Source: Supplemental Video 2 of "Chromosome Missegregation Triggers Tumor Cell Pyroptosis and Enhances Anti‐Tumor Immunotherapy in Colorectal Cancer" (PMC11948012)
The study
The authors work with human and mouse colorectal cancer cells and mouse tumour grafts, and test what the transcription factor YY2 does in cell division, in the fate of tumour cells and in the response to immunotherapy.

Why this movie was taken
It belongs to the comparison of dividing control cells (empty vector pcCon, Video 1) with cells overexpressing YY2 (pcYY2, this movie). The cells are live human HCT116 colorectal cancer cells, transfected and selected with puromycin. DNA is stained with Hoechst 33342, so the signal, shown here in green, reports the nuclei and chromosomes; no other structure is labelled. Single panel, inverted fluorescence microscope, 37 °C and 5% CO2, one image every 5 min. The clock at top left runs from 00:00 to 01:30, read as hours:minutes, which fits 19 frames at 5 min. No scale bar is visible. The authors count mitotic time from nuclear envelope breakdown to the onset of anaphase.

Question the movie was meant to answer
How does the DNA of a YY2-overexpressing cell change in shape and position over time, and if the cell divides, how long does this take and how is the DNA distributed?

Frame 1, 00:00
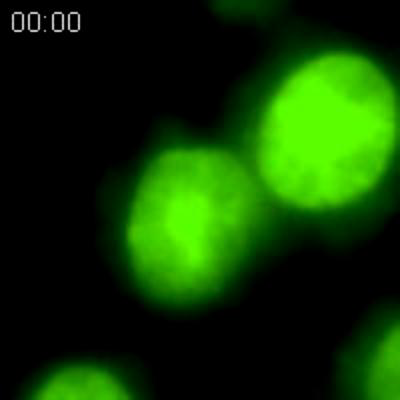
These HCT116 cells carry their genome in nuclei that must be copied, condensed and shared equally at division. Normally, chromosomes compact in prophase, the nuclear envelope breaks down, and spindle microtubules capture kinetochores and align the chromosomes at a plate. Unattached kinetochores keep the spindle assembly checkpoint active, restraining APC/C-Cdc20. Once all are attached, APC/C triggers securin and cyclin B destruction, separase cuts cohesin and sister chromatids part. HCT116 cells are known to be near-diploid with a working checkpoint, so a change in timing or partitioning should stand out. Excess YY2, a transcription factor, could alter this indirectly, through the amounts of checkpoint or spindle proteins; the movie tests whether mitosis is prolonged or DNA is missegregated.

At the start, the two central cells still hold their chromatin in intact-looking, smooth oval nuclei, with no separate chromosomes or metaphase plate, so neither appears to have passed envelope breakdown. The larger nucleus gives more Hoechst signal, which may mean replicated DNA and a G2 or early prophase state, though thickness, dye uptake and focus could also explain it. The intense centres probably reflect thicker or denser chromatin, but display saturation hides their texture. Spindle, envelope and checkpoint proteins are unlabelled and must be inferred.

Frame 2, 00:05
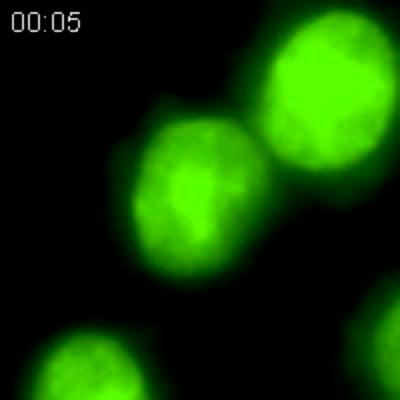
Both central cells are still before nuclear envelope breakdown, so the authors' mitotic clock has not started for either. Each nucleus keeps its smooth oval outline and much the same pattern of dense and paler chromatin. That fits a genome still confined by an intact envelope, where chromatin regions move little over five minutes. The larger nucleus remains the stronger in Hoechst, but its chromatin has not resolved into threads or pulled away from the nuclear edge. It could still be in G2 or very early prophase, since saturation would hide fine condensation, but this interval adds no support for mitotic entry.

The smaller central nucleus and the two at the margins shifted together by nearly the same amount, which points to movement of the field rather than cell migration. The larger central nucleus went about a third farther the same way, so it may also have moved a little on its own. Nothing here yet bears on what excess YY2 does to division.

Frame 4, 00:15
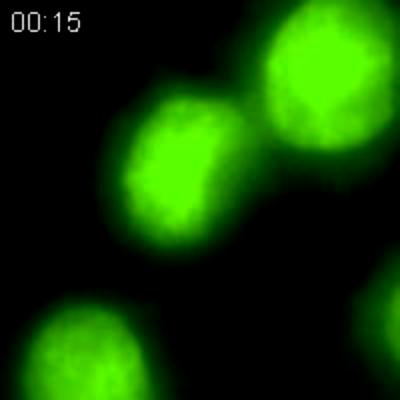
The smaller central cell now appears to be entering mitosis, gathering its chromatin into a more compact mass. At 00:10 its nucleus was still broad and oval, with a slight fading on the side toward its larger neighbour. By 00:15 the strongly stained chromatin fills much more of a narrower body, its edge has become uneven, and the faded flank has drawn inward to leave only diffuse signal. Condensin-driven compaction and loss of the lamina's constraint would explain this, so envelope breakdown probably fell between 00:10 and 00:15, making 00:15 a provisional start for the mitotic clock. Tilting of an intact nucleus could mimic part of it, but a field-wide focus change is unlikely because the neighbours keep their outlines. No plate has formed yet.

The larger nucleus stays smooth and oval, so its stronger Hoechst signal, which I took as a possible sign of G2, did not predict which cell would enter first.

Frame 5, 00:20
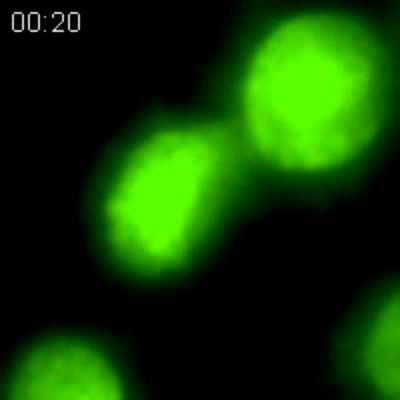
The smaller central cell appears to have moved further into prometaphase, with its chromosomes gathering but not yet aligned. Its strongest Hoechst signal now forms a denser, angular mass, stretched along one axis, with a blunt projection on the side away from the larger neighbour and a tapering lower end. An intact lamina would tend to keep a smooth contour, so this uneven edge strengthens the case that the envelope has broken down, about five minutes ago on the provisional clock. Underneath, microtubules are probably capturing kinetochores and motors drawing chromosomes inward, while unattached kinetochores hold the checkpoint on. The elongation could be an early plate, but the mass is still broad and saturation hides individual chromosomes. The diffuse signal beside it may be out-of-focus chromatin or dye in the cytoplasm, so it is not evidence of stray chromosomes.

The larger nucleus stays smooth and oval, still apparently in interphase or very early prophase. Five minutes of prometaphase is too short to suggest any delay from YY2.

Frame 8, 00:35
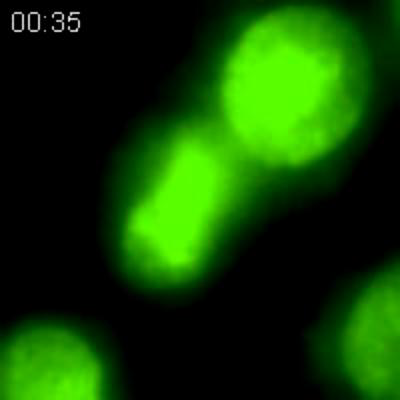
The smaller central cell is aligning its chromosomes into a metaphase-like plate, but alignment looks incomplete. Its broad angular mass narrowed most clearly between 00:25 and 00:30 and is now a compact bar seen roughly edge-on. The bar's long axis points to within about 20 degrees of the larger neighbour, so the spindle poles, unlabelled here, would probably lie off its two flanks, with neither facing that neighbour.

The blunt projection on one flank, on the side away from the neighbour, has persisted since 00:20 and stands out more as chromatin around it joins the plate. It probably contains one or more chromosomes still off the plate, perhaps toward one pole and awaiting CENP-E-driven congression or correction of faulty attachments by Aurora B. A tilted or bent plate could look similar. Unattached kinetochores there would keep the checkpoint on, which would fit the absence of anaphase about 20 minutes after provisional envelope breakdown. That is still within a normal range for human cells, so no YY2-linked delay is evident.

The larger nucleus keeps a smooth, oval outline, with no clear mitotic entry, although the rim on its far side is paler than before.

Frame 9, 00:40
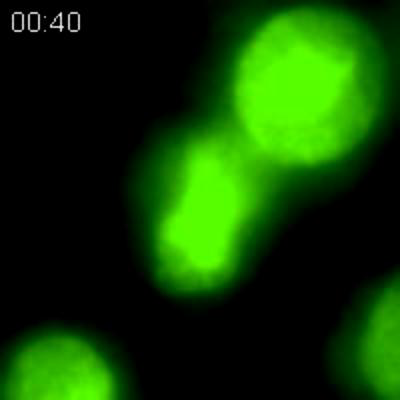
The smaller central cell is still holding at a metaphase-like stage, with sister chromatids together about 25 minutes after provisional envelope breakdown. Its projection on the side away from the larger neighbour now sits closer to the plate and merges more fully with it. This favours off-plate chromosomes being drawn inward, probably by kinetochore motors and microtubule attachment, over chromosomes stranded at a pole. The plate is not yet even, though: its upper end has narrowed while its middle bulges toward the neighbour, and its long axis has turned slightly. The spindle may be rocking, or the plate tilting in depth, which could also make the projection seem shorter.

No gap divides the chromatin into two masses, so separase has probably not yet cut enough cohesin for anaphase. A checkpoint kept on by a few unattached kinetochores would explain the wait, but its length remains ordinary and does not show a YY2 effect. The larger nucleus stays rounded and smooth, without visible mitotic entry.

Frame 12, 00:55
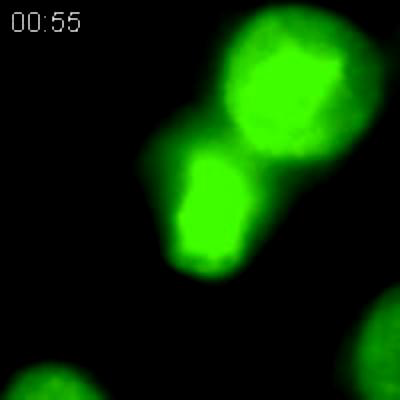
The smaller central cell is still held before visible anaphase, now about 40 minutes after provisional envelope breakdown, with its genome in one mass. The projection on the side away from the larger neighbour had largely merged into the plate by 00:50. This strengthens the idea that its chromosomes were drawn in rather than stranded, although tilting could also hide them. By 00:55 the mass is slightly shorter and about a tenth thicker. The plate may be rotating in depth, or sister chromatids may just be starting to part, but no gap separates two sets, so anaphase cannot be called. A few unattached kinetochores could still be sustaining the checkpoint, or APC/C could already be active with cohesin cleavage incomplete. The wait is not abnormal for this line: an earlier study of YY2 in HCT116, timed the same way, reports a control mean of 53.6 minutes [PMC11234461]. A YY2 effect needs the control comparison.

The larger nucleus stays smoothly bounded. Its saturated core has spread and has a sharp corner beside a paler far rim, but without threads or envelope loss this could be a focus or tilt effect rather than condensation.

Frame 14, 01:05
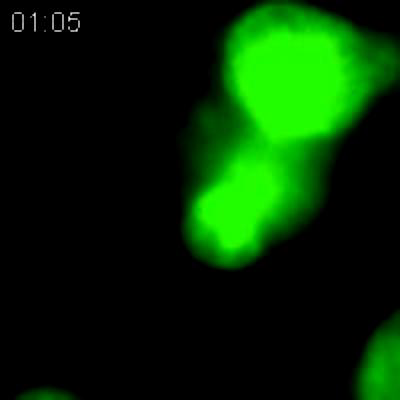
The smaller central cell may be starting to part its sister chromatids, about 50 minutes after provisional envelope breakdown, but no gap yet shows it. The mass changed little in outline up to 01:00, although its long axis had begun to turn. By 01:05 the axis had swung about 20 degrees farther and the mass had become knobbly. A blunt lobe on the side away from the larger neighbour and a narrow lower end now mark two corners of its far part, while the rest reaches toward the neighbour. Early anaphase with the spindle lying obliquely would give this shape. Chromosomes slipping off the plate through unstable attachments, a rotating spindle or cohesion fatigue could do so too; if attachments are faulty, the checkpoint would keep APC/C restrained. The wait is close to the 53.6-minute control mean reported for HCT116 [PMC11234461], so it does not by itself suggest a YY2 delay.

The larger nucleus has lost its even oval outline: its dense chromatin has become broader and rounder, about 40% larger in area than at 00:55, and a faint extension appears on its far side. Condensation around envelope breakdown would fit, but so would nuclear deformation, focus, display scaling or an overlapping cell, since saturation hides any chromosomes.

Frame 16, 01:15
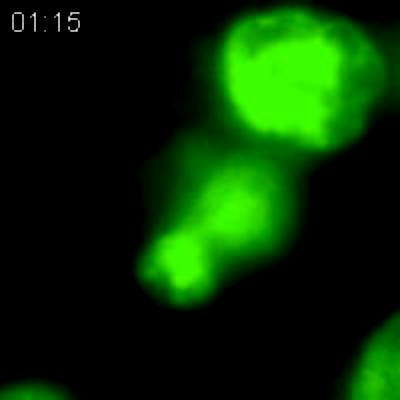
The smaller central cell now appears to be dividing its genome: its single chromatin mass was drawn into a waisted shape at 01:10 and split into two dense regions by 01:15. The far one moved away from the larger neighbour by much more than the field drifted. At 01:10 the far chromatin forms a short bar lying nearly across the direction of separation, as a set of sister chromatids pulled to one pole would. The same lobe and lower tip bounded the mass at 01:05, so separation may have begun by then. APC/C activation, separase cleavage of cohesin and spindle elongation would explain this. Anaphase onset would then fall between 01:00 and 01:10, about 45 to 55 minutes after provisional envelope breakdown. The sets part obliquely to the 00:55 plate instead of at right angles to it, so the spindle probably turned, or the plate was tilted in depth.

The two masses look unequal, one compact and bright, the other broad and dim, with faint signal between them. Missegregation or a chromatin bridge is possible, but the broad mass is blurred, so one set may lie out of focus or overlap another nucleus.

The larger cell probably entered prometaphase: jagged, notched chromatin now sits off-centre within a rounded, weakly stained body, strengthening the case for envelope breakdown.

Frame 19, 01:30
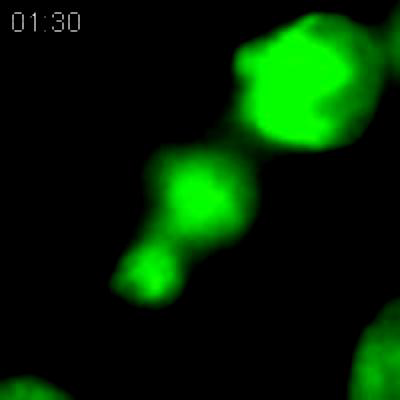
The smaller central cell continues its division: its two chromatin masses have moved steadily, ever more slowly, about 40% farther apart without rejoining, which supports anaphase onset between 01:00 and 01:10. The narrowing waist between them fits late anaphase or telophase with a cytokinetic furrow, though membrane and actomyosin are unlabelled. Hoechst signal at the waist has fallen by about a third since 01:15 and resolves into no strand, so blur or a thinning link explains it at least as well as a lasting bridge. The compact mass has softened and dimmed, probably as its chromatin begins to decondense or leaves focus. The mass nearer the larger cell still looks bigger even as its core grows more distinct, so unequal partitioning remains plausible, but blur and a display change at 01:30 prevent measurement. The control cell in Video 1 also leaves unequal-looking masses joined by a waist, so neither feature points to YY2. Fragmentation of a dying cell is less likely but not excluded.

The larger cell still has irregular, notched chromatin that keeps changing shape without forming a clear plate. A knob now protrudes from its flank, on the side opposite the pale part of the cell, perhaps unaligned chromosomes or a membrane bleb. This fits prometaphase, with the checkpoint probably active, but its duration is cut off here. The smaller cell's 45 to 60 minute mitosis outlasts the Video 1 control's roughly 15 to 30, but one cell of each cannot show a YY2-linked delay; many must decide.

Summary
Dividing cells must condense their genome, align it under the spindle checkpoint, then release cohesin so that sister chromatids part. Only DNA is labelled here, so spindle, envelope and checkpoint activity are inferred. The smaller central cell kept an oval interphase-like nucleus until 00:10, and by 00:15 its chromatin had compacted and lost its smooth edge, suggesting envelope breakdown. Chromosomes gathered into a plate-like bar by 00:30 to 00:40, with a lobe still protruding. The cell then held one mass until about 01:00; it turned and became knobbly at 01:05, was waisted at 01:10 and split into two regions by 01:15, and these moved apart through 01:30, as in late anaphase or telophase. A checkpoint kept on by poorly attached kinetochores would explain the hold. The larger neighbour stayed smoothly bounded until about 01:00, its dense chromatin broadened by 01:05, then became irregular and notched from 01:10 to 01:15, probably in prometaphase, and it had formed no clear plate by 01:30.

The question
This movie answers partly. One YY2-overexpressing cell appears to divide: its DNA goes from oval nucleus (00:00) to compacting mass (00:15), uneven plate (00:40), knobbly mass (01:05) and two masses (01:15 to 01:30). Envelope breakdown at 00:10 to 00:15 and anaphase onset at 01:00 to 01:10 give about 45 to 60 minutes. That is longer than in the Video 1 control cell (roughly 15 to 30 minutes), but an empty-vector cell in Video 11 takes about 40 to 50. An earlier study of YY2 in HCT116 reports means of 53.6 minutes for controls and 73.7 with excess YY2, which activates transcription of the checkpoint gene BUB3 [PMC11234461]. This cell is therefore not clearly delayed. The two masses look unequal, suggesting missegregation, but so do the control's in Video 1; blur, saturation and a display change late in the movie prevent measurement, and a dying, fragmenting cell is not fully excluded. The second cell's mitosis is cut off. Whether YY2 caused any delay or imbalance needs many cells.

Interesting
1. A lobe beside the plate seemed to merge by 00:50, and a lobe stood out again at 01:05 as the mass turned. The first could hold chromosomes with unstable attachments, or be a tilting plate; the second is better read as one corner of a chromatid set starting to move. Low to moderate confidence. Kinetochore, tubulin and Mad2 labels in three-dimensional imaging would distinguish these.

2. Faint Hoechst signal lies between the separating masses from 01:15 and weakens steadily to 01:30. It could be a thinning chromatin bridge from entangled or fused chromosomes, which might break or form micronuclei, or simply blur; the control in Video 1 has a similar waist. Low confidence. H2B imaging through the next interphase, with fixed staining for PICH, BAF and γH2AX, would test it.

3. The larger nucleus gave the stronger Hoechst signal throughout, and its chromatin stayed irregular for about 20 minutes, to the end of the movie. It might be a tetraploid cell struggling to align extra chromosomes, or a normal G2 cell in early mitosis. Low confidence. Chromosome painting, centrosome counts and longer filming would tell. Strong illumination prolongs mitosis in human cells [PMC10620154] and could also slow either cell here, so matched, lower-dose controls would help.

